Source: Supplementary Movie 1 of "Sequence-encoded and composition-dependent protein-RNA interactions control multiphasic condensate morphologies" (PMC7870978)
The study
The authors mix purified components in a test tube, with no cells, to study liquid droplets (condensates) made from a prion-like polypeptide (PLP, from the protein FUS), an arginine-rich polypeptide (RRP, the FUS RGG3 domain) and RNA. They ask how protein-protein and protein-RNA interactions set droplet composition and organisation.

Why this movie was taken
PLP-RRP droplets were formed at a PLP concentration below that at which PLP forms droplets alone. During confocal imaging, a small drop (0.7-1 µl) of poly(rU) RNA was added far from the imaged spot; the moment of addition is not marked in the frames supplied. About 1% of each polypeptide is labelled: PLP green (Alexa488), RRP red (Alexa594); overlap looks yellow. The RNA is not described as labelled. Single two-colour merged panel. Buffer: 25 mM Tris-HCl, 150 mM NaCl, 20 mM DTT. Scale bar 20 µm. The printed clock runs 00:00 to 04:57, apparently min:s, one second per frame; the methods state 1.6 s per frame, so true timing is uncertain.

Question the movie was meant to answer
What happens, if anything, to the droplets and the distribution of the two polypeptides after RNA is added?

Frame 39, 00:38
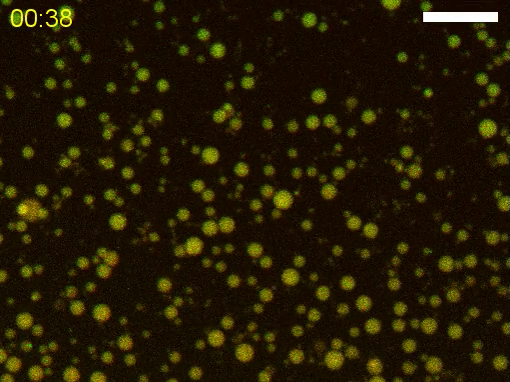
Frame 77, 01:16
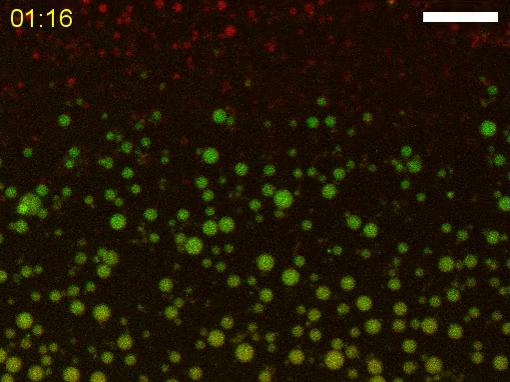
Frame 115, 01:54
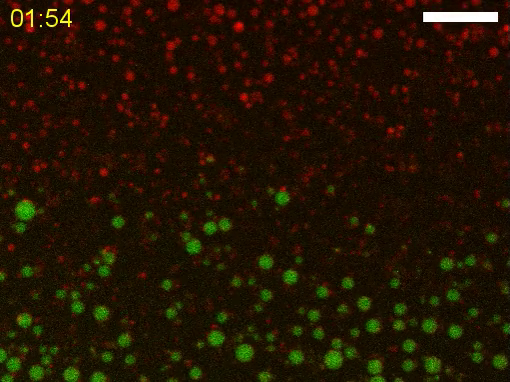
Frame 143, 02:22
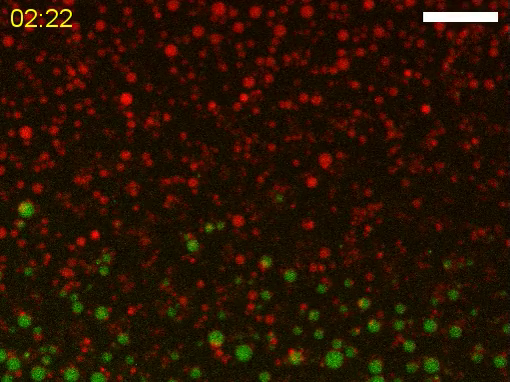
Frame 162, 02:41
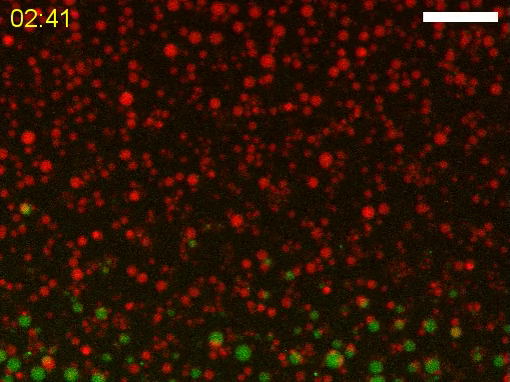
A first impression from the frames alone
RRP passes through a dispersed state before it condenses again. Frames: near the clock edge RRP leaves the droplets by about 00:50, a faint diffuse RRP haze is present at 00:59, fine specks appear by 01:07 and distinct bodies by 01:16, mostly away from old droplet sites. A similar sparse band then moves across the field. Known: arginine-rich peptides and RNA condense within a window of mixing ratios, with soluble charged complexes outside it. Inference: the leading edge carries too little RNA, so RRP first forms small soluble complexes and condenses only when the local RNA:RRP ratio rises. RNA stripping RRP at a lower dose than it condenses it would be an ordered two-step switch, beyond simple competition. Alternatives are a plain nucleation delay, or bodies forming above the focal plane and settling.

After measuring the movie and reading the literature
RRP leaves droplets while the surrounding liquid dims
When RNA spreads into these droplets, the arginine-rich peptide drains out of them some 16 frames before new peptide-RNA droplets appear, and the liquid between droplets becomes slightly dimmer in that peptide rather than brighter, which argues against the peptide simply dispersing on the spot.

RNA converts PLP-RRP droplets into RRP-RNA droplets, and the reader noticed a sparse zone between the two. The zone is real. Dividing the field into 42 blocks, red inside old droplets is half gone before new red bodies cover 1% of the area in all 42, by a median of 16 frames. The old droplets then still hold at least 90% of their green in 10 of 11 bands. These blocks share one front in one movie; the same order appears in the only other movie, where new RRP material gathers on the RNA-facing surfaces of surviving droplets.

The proposed dispersed state did not pass the tests I could run. RRP dissolving on the spot should brighten the liquid as droplets empty. At half-loss the liquid is instead dimmer than at the start in 42 of 42 blocks, by about one grey level, with the minimum tracking the front. Movie 2 shows a similar small dip. A haze does appear later, but it exceeds the starting level before the first bodies in only 22 of 42 blocks and after them in 17, so it may simply be the first bodies. The stated cause, too little RNA at the leading edge, cannot be tested because RNA is unlabelled; the published window makes it unlikely, since RRP with poly(rU) alone condenses above about 0.001-0.01 nucleotides per arginine.

The best remaining reading is depletion: RNA consumes free RRP, and droplets release RRP to follow. Dimming is unrelated to local droplet area (rho 0.06), and RRP loss is unrelated to droplet size. This is inference. Against it, the dip is tiny in a compressed, display-scaled movie; in one region mean dimming fades with distance from droplets and its half-time is nearly flat in the lower bands; and the buffer control in Fig. S16a also looks darker after the first image. Fig. S16b, with a different dye on RRP, shows dark liquid ahead of new bodies, but only by eye. Growth delay and movement in z remain possible.

The main event is already published: Fig. 2b plots the red pixel count falling and recovering, with an "RRP Exit" window, and the authors told reviewers that RNA also takes dilute-phase RRP. The local lag and the liquid measurement are additions. New bodies sit almost randomly relative to old droplets, so in Movie 1 emergence from droplet surfaces is at best a partial description. Competitor-driven dissolution is known in general.

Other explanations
(a) First reader: low RNA strips RRP into small soluble complexes, ~10-15%. Against: the liquid is dimmer at droplet half-loss in 42 of 42 blocks; the low-RNA edge of RRP-poly(rU) condensation is near 0.001-0.01 nucleotides per Arg (Fig. S7), too little to hold most RRP by charge matching (inference; diagram lacks PLP and stops near 1.5 mM Arg). For: a haze is present; dye quenching in complexes or fast escape in z could hide a release.
(b) Nucleation and growth delay, RRP present as unresolved droplets, ~15%. For: specks grow, haze and bodies are not separable in time, lag is roughly constant. Against: alone it predicts brighter liquid during exit.
(c) Settling or transport in z, ~10%. For: in-plane red ends above start and the authors say droplets fall to the coverslip. Against: bodies appear in order with the front. Not excluded without z-stacks.
(d) Artefact for the exit-then-bodies order, <5%: green is kept in the same droplets and the order repeats in Movie 2. For the dimming alone an optical or display contribution is more likely (~25%).

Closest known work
Nearest: PMC7870978 (source, opened): same movie, same drop and recovery, same competition explanation, and the authors note RNA also uses dilute-phase RRP. Left as new: the local lag and the dimming of the liquid.
PMC8211317 (opened): linkage theory; a ligand favouring the dilute-phase scaffold weakens phase separation. Equilibrium, no front.
PMC12107180 (opened): MEX-5 dissolves PGL-3/poly-rU condensates by sequestering RNA, with dilute phase measured. Partner taken is RNA; in the passages read, no re-formation as new droplets.
PMC13749372 (opened): FUS LC-RGG1 reentrant with polyU; one protein, premixed.
PMC12236490 (opened): PAR displaces FUS prion-like/Arg-rich contacts; different outcome.
PMC11163273 (opened): simulated equilibrium demixing.

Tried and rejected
Separate haze stage: my first reading, withdrawn after the block count (22 of 42 before, 17 of 42 after). Lag against distance to separate threshold from delay: inconclusive, RNA start and source distance unknown. Droplet size as driver of RRP exit: rejected (rho=-0.02; PLP loss 0.72). Local droplet light as cause of dimming: not supported (rho=0.06, n=42), but distance trend in y 200-290 mean goes the other way. Avoidance of old sites: rejected, near chance. Texture threshold unreliable at y=174, 206. A check returned nothing; rerun as a check.

